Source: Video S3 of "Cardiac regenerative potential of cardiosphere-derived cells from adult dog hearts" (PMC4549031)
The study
The authors grow cardiosphere-derived cells (CDCs) from adult dog heart tissue, with dog bone-marrow mesenchymal stem cells (MSCs) as control cells, and test them in culture and in a mouse model of dilated cardiomyopathy. In one culture test, neonatal rat cardiomyocytes (NRCMs) on fibronectin-coated plates are kept in medium conditioned by dog CDCs, in medium conditioned by dog MSCs, or in plain serum-free IMDM.

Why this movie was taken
It is the MSC-conditioned-medium condition of a set of three; the companion movies show CDC-conditioned medium and plain IMDM. The conditioned media were collected after 3 days on the stem cells; the fixed-cell assays on NRCMs were done after 3 days of incubation, but the time of filming is not stated. Single grey-scale transmitted-light view, apparently without a fluorescent marker. No clock or scale bar is visible in the frames shown; frame interval and scale are not given. About 38 of the 96 frames are distinct. The arrow in the first frame looks like a computer mouse pointer, not part of the sample.

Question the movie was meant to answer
Do the cardiomyocytes in this medium show contractile movement, and if so, where, how strongly and how regularly?

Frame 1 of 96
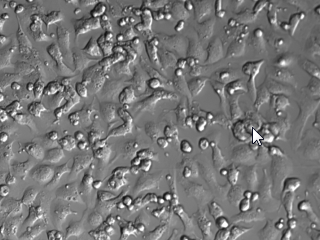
The culture contains neonatal rat heart cells on fibronectin, living on whatever dog MSCs released into serum-free medium. From other work, neonatal cardiomyocytes often beat without external pacing: the membrane depolarises, calcium enters through L-type channels and triggers further release from the sarcoplasmic reticulum, and calcium binding to troponin lets myosin pull on actin until calcium is pumped away. Gap junctions can pass the impulse between touching cells, so a well-connected sheet tends to beat together while separated islands keep their own rhythm or stay silent. The movie asks whether MSC-secreted factors leave these cells able to contract.

At this moment the population is mixed. Many cells are spread thin and adherent, some polygonal and some spindle-shaped, with bare substrate between them, so mechanical and electrical coupling is probably patchy. Many others are rounded and thick, giving strong relief, singly or in clumps with small bleb-like spheres; these are probably poorly attached, stressed or dying, though shape alone cannot prove death. Without a marker, cardiomyocytes cannot be securely told from the fibroblasts that usually accompany them. One compact cluster of rounded, granular cells, marked by the operator's pointer, touches spread neighbours and is a candidate beating site, but a single frame cannot show contraction.

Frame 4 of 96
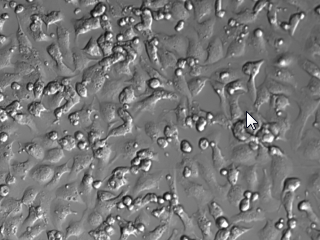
The cells cannot be judged for beating here, because this is the same still image held on screen: every cell, granule and edge is identical and only the operator's pointer has moved. A beating culture would look just as motionless in a held image, so rest between beats, quiescence and even vigorous beating all remain open.

The pointer's move does expose small rounded bodies where the lobes of the candidate cluster meet, while it hides part of the upper side. The lobes therefore seem to be in contact, which would allow electrical coupling, but functional gap junctions cannot be seen here. A twitch in one lobe should drag the other or tug the attached spread neighbours, so this contact is a useful place to watch once the cells are actually sampled again.

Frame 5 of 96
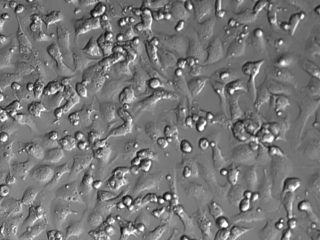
The cells still give no information about contraction, because the same image is being held and only the pointer has left it. Stillness here is not evidence of rest or quiescence.

With the pointer gone, the upper side of the candidate cluster can be read. A rounded, granular lobe sits pressed against the larger lobe, and thinner granular material extends from it toward the spread cells above. These structures were covered before, so they are not new growth or movement. The cluster is probably several cells piled together, perhaps including dying ones. If any are cardiomyocytes, their shortening should shift this lobe and its thin attachments, making them useful places to look for a beat.

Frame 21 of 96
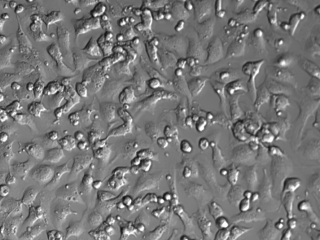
The culture shows no contraction in what is only its second distinct view, since one image was held until now. The candidate cluster keeps its lobe outlines, internal granules and thin connecting strand. The wider field agrees: the thick, angled cells that bridge several neighbours, and the spread cells beneath them, hold their edges and attachments, with no shortening or tugging. The cells have also neither crawled, rounded up further nor formed visible new blebs, so the interval is probably short compared with migration or cell death, which usually take minutes to hours.

Two matching views are what a beating cardiomyocyte would give if both fell while calcium was back in its stores and myosin had let go of actin. Cells that never fire would look the same. Two samples cannot separate these, and they show no effect of the MSC-conditioned medium.

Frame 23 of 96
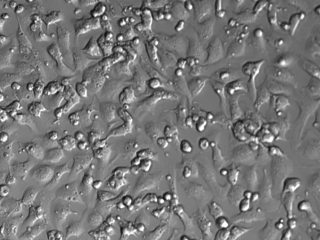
The cells remain mechanically still while a blurred, streaked body glides a short way over the layer beside an elongated, granular spread cell. Its blur places it out of focus, probably above the cells, so it is most likely a loose cell or debris carried by the medium and not a contracting margin. Its motion also shows that this is a new image, so the stillness of the cells is a genuine sample.

Neither the candidate cluster nor a second group of thick, granular cells farther across the dish contracts. In that second group, a fine straight process runs from one granular cell toward a neighbouring rounded cell. Shortening should tighten, slacken or swing it, yet its line and both ends stay put, and the bent, thick cell nearby keeps its angle and tapering attachment. Such attachments can hold a steady actomyosin tension in fibroblasts as well as cardiomyocytes, so the cells may be silent or at rest between beats.

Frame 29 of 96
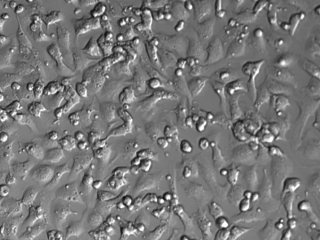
The cells stay mechanically quiet throughout this interval. The candidate cluster keeps its lobes, granules and connecting strand in place, and the thick, bent cell and the granular clumps near the middle of the field neither shorten nor pull on the spread cells around them. Only the blurred body above the layer keeps gliding on. With several new views now showing the same shape, a fast regular beat in these cells becomes less likely, because some samples should catch shortening or relaxation. Slow or occasional beats could still fall between them.

Lack of movement is also not the same as lack of excitation or of tension. A well-spread cell gripping fibronectin on a rigid dish contracts almost isometrically, so a weak calcium transient could raise tension with little visible displacement. Rounded, loosely held cells would resist less, yet they too are still; many may be non-myocytes or too damaged to contract. Without a calcium or voltage signal, these possibilities cannot be separated.

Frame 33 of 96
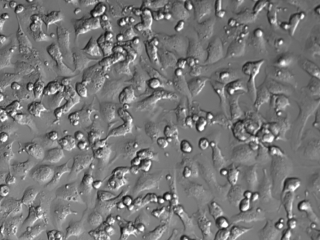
Cells in several separate parts of the culture shift very slightly together at the end of this interval, the first sign of a possible twitch. The elongated, granular spread cell, thick cells higher in the field, the row of touching cells lower down and part of the candidate cluster each move by well under 1% of a cell width, in different directions. A knock to the dish would carry them all the same way, and many isolated rounded cells do not move at all, so active pulling within the layer is the better reading.

If this is a beat, it is either very weak or was sampled on its rising or falling phase, with calcium only partly engaging myosin. Movement of distant groups in the same view would then suggest a shared impulse, although pulling through attached neighbours could contribute. The change is too small to be sure from one view: it needs to reverse, and the same pattern needs to return. The bent cell and the fine process barely move, and the blurred body above the layer simply drifts on.

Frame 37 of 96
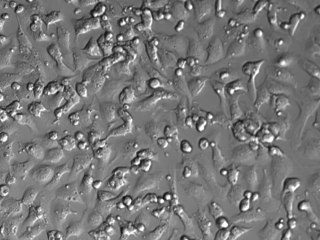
The cells return to their earlier positions, so the slight shift at frame 33 reverses almost completely by the next distinct view. Reversal is what relaxation would give: calcium is pumped back into the sarcoplasmic reticulum, myosin lets go of actin, and the stretched attachments pull each cell back. A faint trace of the same displacement perhaps reappears at the end of the interval, at about half the earlier strength, which is too little to count as a second beat.

Most cells otherwise hold their shapes. One small rounded cell against a slender neighbour has turned slightly, probably because it is loosely held. Rounded, granular cells that do not move need not be relaxed: from other work, injured cardiomyocytes short of ATP or overloaded with calcium can shorten and fail to relax, since myosin needs ATP to release actin. Poor attachment or a non-myocyte identity would explain the rounding equally well. Any beat here is therefore weak, and its rhythm is unknown.

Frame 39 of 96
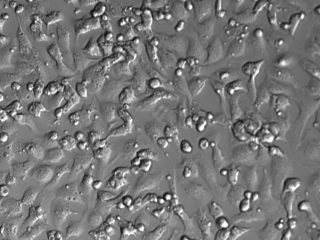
The culture shows no clear contraction over this short interval. The candidate cluster, the bent cell and the granular cell with the fine process all keep their shapes, and the spread cells between them are not pulled. Any trace of the slight shift seen in the previous interval is gone, as expected once myosin has released actin.

The blurred body above the layer keeps gliding past the spread cells, as loose material carried in the medium would, and the cells beneath it do not follow. The small rounded cells and spheres in the focal plane hold their places, so they are probably stuck to the fibronectin or to their neighbours. Weak attachment need not mean complete detachment, and some of these cells may still be alive. The views are distinct, so this is a genuine sample of stillness, fitting cells between beats as well as cells that are not firing.

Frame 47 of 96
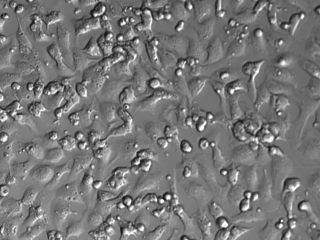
The culture shows no contraction over this longer interval. The bent cell keeps its angle and tapering foot, the granular cell keeps its fine process to the rounded neighbour, and the candidate cluster holds its lobes and the strand between them. In every distinct view the spread cells keep their positions, and the slight shift seen at frame 33 does not return. If that was a weak twitch, the next one is either later or fell between views.

The only clear travel is the blurred body above the layer, which has moved about half a cell width. A few small rounded cells beside it and elsewhere rock a little, as loosely held cells do, without pulling any neighbour. The thin margins of the spread cells show no protrusion or retraction. Crawling and spreading, driven by actin turnover, usually take minutes, so this fits a short recording and does not mean that the cells are inactive or dead. Nothing here can be assigned to the MSC-conditioned medium.

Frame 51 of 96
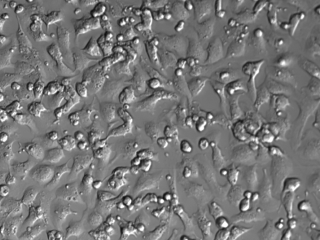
The culture shows no contraction over this short interval. The candidate cluster keeps its lobes and connecting strand. Lower in the field, a row of rounded and elongated cells lies beside a long, slender spindle-like process, and the spacing between these cells and the line of the process stay the same. Cells touching end to end like this could pass on a pull from any one member that shortened, yet none is displaced here. Contact alone does not show that they are myocytes or joined by working gap junctions.

The blurred body above the layer continues its drift toward a small clump of rounded cells near the candidate cluster, so these are distinct views and the stillness is real. The cells could be silent, between infrequent beats or held in steady tension, and views this close together barely shift that balance.

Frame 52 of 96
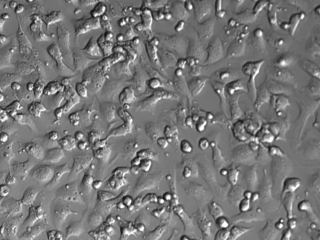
The culture shows no contraction between these two consecutive frames. The granular cell with the fine process keeps its ragged lower edge and its link to the rounded neighbour, the bent cell keeps its angle, and the candidate cluster keeps its lobes and strand. The row of touching cells lower in the field is not displaced either.

No cell was caught partway through shortening or relengthening. In neonatal cardiomyocytes a twitch and its relaxation typically take a few tenths of a second, so neighbouring views can catch one in progress only if a cell fires in that window. The blurred body above the layer has moved, so this is a new view and not a repeat, but one such pair hardly changes the balance between silent cells, cells between beats and cells under steady tension.

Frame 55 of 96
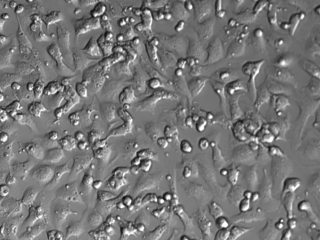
The culture shows no contraction over this short interval. The bent cell keeps its angle and tapering foot, the granular cell keeps its fine process, and the clump of rounded cells beside it keeps its spacing. The candidate cluster and its strand are also unchanged.

The insides of the cells are just as still: the granules in the bent cell and the rounded, vacuole-like hollows in the granular cell do not shift. A twitch would normally carry such contents along with the sarcomeres, so they are a second check on shortening, and they give no sign of it. In living cells, motors and diffusion also move small organelles, but such movement may be too slight to resolve here over so short a time, so this stillness is not evidence of death. The body drifting above the layer has moved a little, so this is a new view; the choice between silent cells, cells between beats and cells under steady tension is unchanged.

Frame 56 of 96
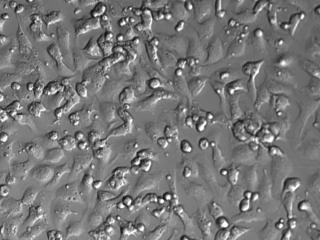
The culture shows no contraction between these two consecutive frames. The candidate cluster keeps its lobes and strand, the row of touching cells lower in the field keeps its spacing, and the slender process beside it does not bend.

Between these groups, several rounded cells sit apart from one another on or among thinly spread cells, and they also keep their outlines. If any are cardiomyocytes without a coupled neighbour, they could beat only by firing on their own, since no impulse would reach them through gap junctions. Their stillness therefore says little about whether connected cells elsewhere can conduct or contract, and they may equally be non-myocytes or dying cells. The blurred body above the layer moves on between the two views, so they are distinct, but so short a sample leaves silent cells, cells between beats and cells under steady tension all possible.

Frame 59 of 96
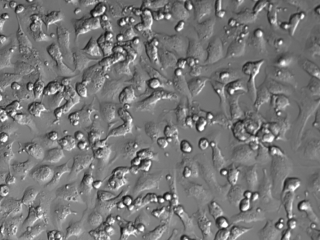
Cells across the culture twitch together here, weakly but over most of the field. The elongated, granular spread cell moves by about 2% of a cell width. Thick cells higher in the field, the row of touching cells lower down, part of the candidate cluster and many thinly spread cells move by up to about half as much again or less, and an oval, granular cell changes shape slightly. If these are cardiomyocytes, calcium has reached troponin and myosin is pulling on actin, while the fibronectin grip limits how far each cell can shorten.

Neighbouring groups move in different directions, which a knock to the dish would not do. Sharp-edged rounded cells lying apart and one lobe of the candidate cluster do not move at all, which argues against a focus shift. The still rounded cells are thus probably non-myocytes, dying cells or cells outside the coupled network. The pattern matches the fainter shift at frame 33, so the same cells probably contracted then too. Movement of distant groups in one view suggests a shared impulse, although mechanical pulling could carry some neighbours along.

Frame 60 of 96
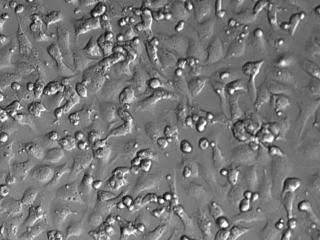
The culture relaxes here, and nearly all the cells displaced at frame 59 return to where they were before it. The elongated spread cell, the thick cells above it, the row of touching cells and the moving part of the candidate cluster recover in the same step, leaving only a few percent of the displacement. This completes one shortening and recovery, so frame 59 caught a real, brief twitch and not a lasting change of shape.

If these are cardiomyocytes, calcium is being returned to the sarcoplasmic reticulum by SERCA and expelled by sodium-calcium exchange, so myosin releases actin. Elastic recoil, from titin and the stretched fibronectin attachments, would then re-extend the cells. Recovery of distant groups together fits a common electrical event better than separate pacemakers firing by chance. The movement is nevertheless small, and with only frame 33 as an earlier match the rhythm cannot be measured.

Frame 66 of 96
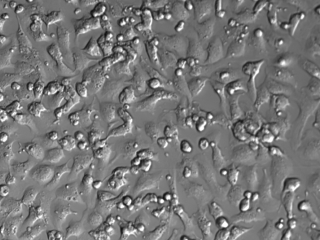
The culture returns to mechanical stillness, and no second twitch is caught in the distinct views of this interval. The spread cells stay in place, the rounded cells among them keep their spacing, the candidate cluster holds its lobes and strand, and the slender process beside the row of touching cells does not bend.

A pause is expected of a slow or irregular pacemaker whose membrane has not yet drifted back to threshold. A twitch brief enough to rise and fall between views could also be missed, since the one at frame 59 was gone by the next. The blurred body above the layer meanwhile slides over the edge of the small clump of rounded cells near the candidate cluster, and its edges look sharper than before. It is passing over the clump and not contracting with it, so it should not be mistaken for a moving cell margin.

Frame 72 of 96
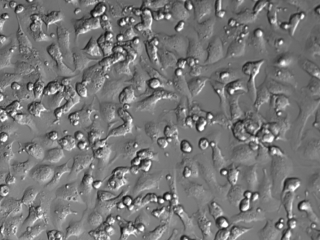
The culture shows no clear second twitch in this interval. A very faint displacement resembling the one at frame 59, under a tenth of its size, perhaps appears around frame 70, but it is too close to the limit of what can be measured to count as a beat. The thinly spread cells below the isolated rounded cells keep their faint margins, the slender process beside the row of touching cells does not bend, and the candidate cluster keeps its lobes and strand.

Any beating is therefore infrequent, or mostly falls between views. From other work, a neonatal myocyte's spontaneous firing depends on small inward currents slowly bringing the membrane to threshold, and coupling to non-beating neighbours can drain that current. Such loading could slow the rhythm here, but this unlabelled view shows neither current nor coupling. The body above the layer continues across the small clump without disturbing the cells under it.

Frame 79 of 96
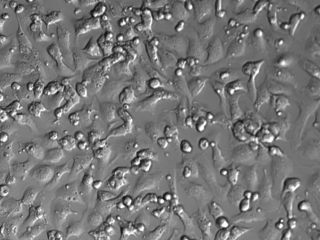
The cells stay mechanically still, while the loose body above them slides across a small clump of rounded cells near the candidate cluster. As it passes, the clump's upper edge seems to change from lumpy to smoother, but this is the body's own outline moving over the edge. The same body has glided steadily from the elongated spread cell since early in the movie, and the rounded cells under it do not shift. It reports flow or settling in the medium, not a margin relaxing, a fibroblast edge unfolding or a bleb retracting.

The broad spread cell below the isolated rounded cells keeps its outline, and the candidate cluster and its strand are still. The twitch pattern of frame 59 does not return in these views, so the cells are again between beats or silent, with no rhythm to measure.

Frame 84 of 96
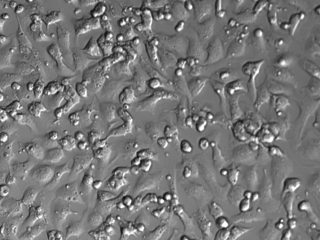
The culture stays mechanically still over this interval. The thinly spread cell below the isolated rounded cells keeps its granular centre and its attached margins, so it neither gathers nor flattens. The rounded cells nearby and the slender process are not displaced, and the candidate cluster keeps its lobes and strand. No part of the displacement seen at frame 59 returns.

The main movement is again the loose body drifting over the small clump near the candidate cluster, without pulling the cells beneath it. Inside one isolated, ring-shaped rounded cell the contents change slightly while its outline stays fixed. Organelle motion or rocking in a loosely held cell could do this, and neither needs a contraction. Stillness here fits a long pause between weak beats, with the membrane not yet back at threshold, as well as cells that have stopped firing.

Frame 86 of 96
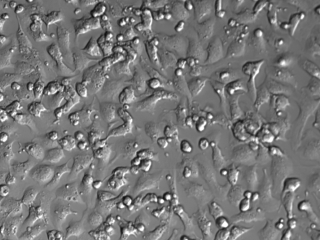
The culture shows no contraction over this short interval. The candidate cluster keeps its lobes, granules and strand, and the broad, thin cells spread just beneath it keep their faint margins and are not pulled. The vacuolated cell farther below and the thick cell with the long stalk-like foot also hold their shapes. The loose body above the small clump moves a little further, so this is a new view.

The cells that moved together at frame 59 do not do so again. A cardiomyocyte between beats would look like this, with calcium held in the sarcoplasmic reticulum until the next depolarisation, but so would one that has stopped firing. The culture has therefore shown one clear, weak twitch and a fainter match at frame 33, without enough repeats to give a rate or to say whether the rhythm is regular.

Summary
Neonatal rat cardiomyocytes can beat without pacing: depolarisation lets calcium in, stored calcium is released, myosin pulls on actin, and calcium removal allows relaxation. Gap junctions can spread the impulse between touching cells.

Here, spread polygonal and spindle-shaped cells share the fibronectin with many rounded, granular or bleb-like cells, with bare substrate between them. Frames 1 to 20 are one held image, so they say nothing about beating. At frame 33 separate groups shift very slightly together and almost recover by the next view. At frame 59 the same cells move again, about five times farther but still only by about 2% of a cell width at most, and are back by frame 60. Traces at frames 37 and 70 are too faint to count. Between these moments the cells are still. The largest steady movement is not contraction: a blurred, loose body glides above the layer for about three cell widths and crosses a clump near the candidate cluster late in the movie.

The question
The movie answers mostly yes: the culture twitches, but weakly and seldom. The frame 59–60 event includes shortening and recovery, involves most of the field including part of the candidate cluster, and moves groups in different directions while isolated rounded cells stay fixed, so neither a knock nor a focus shift explains it. Frame 33 repeats its pattern. The rhythm cannot be given, because brief beats may fall between views and the frame interval is unknown. In the companion movies, the CDC-conditioned culture is a nearly continuous layer with several typical displacements about three to four times larger, while the plain IMDM culture shows no shared twitch. These are single fields at different cell densities, so they suggest an order, CDC above MSC above IMDM, but do not prove that the medium caused it.

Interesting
1. Many rounded, bleb-like cells stay fixed while their spread neighbours twitch, and a few rock slowly on their own. They may be dying cells, myocytes in contracture or poorly attached non-myocytes. I am confident of the shapes, not of the cause. Live annexin V and propidium iodide staining, then troponin T and vimentin staining of the same cells, would separate these.

2. The twitch is very small. Weak calcium release, few myocytes or a rigid dish that holds the cells nearly isometric could each explain this; in human stem-cell-derived cardiomyocyte sheets, rigid dishes also distort the contraction pattern [PMC9299844]. I am confident of the twitch, not of why it is weak. Fast, uncompressed filming with calcium imaging, repeated on soft gels carrying traction beads and with blebbistatin, would test it.

3. Groups separated by apparently bare substrate move in the same view. Thin cells or fine processes may couple them electrically, or movement may be passed on by pulling. The timing is clear only to within one view; the coupling is a guess. Connexin-43 staining, dye transfer and voltage mapping during point pacing would show whether impulses cross between groups.

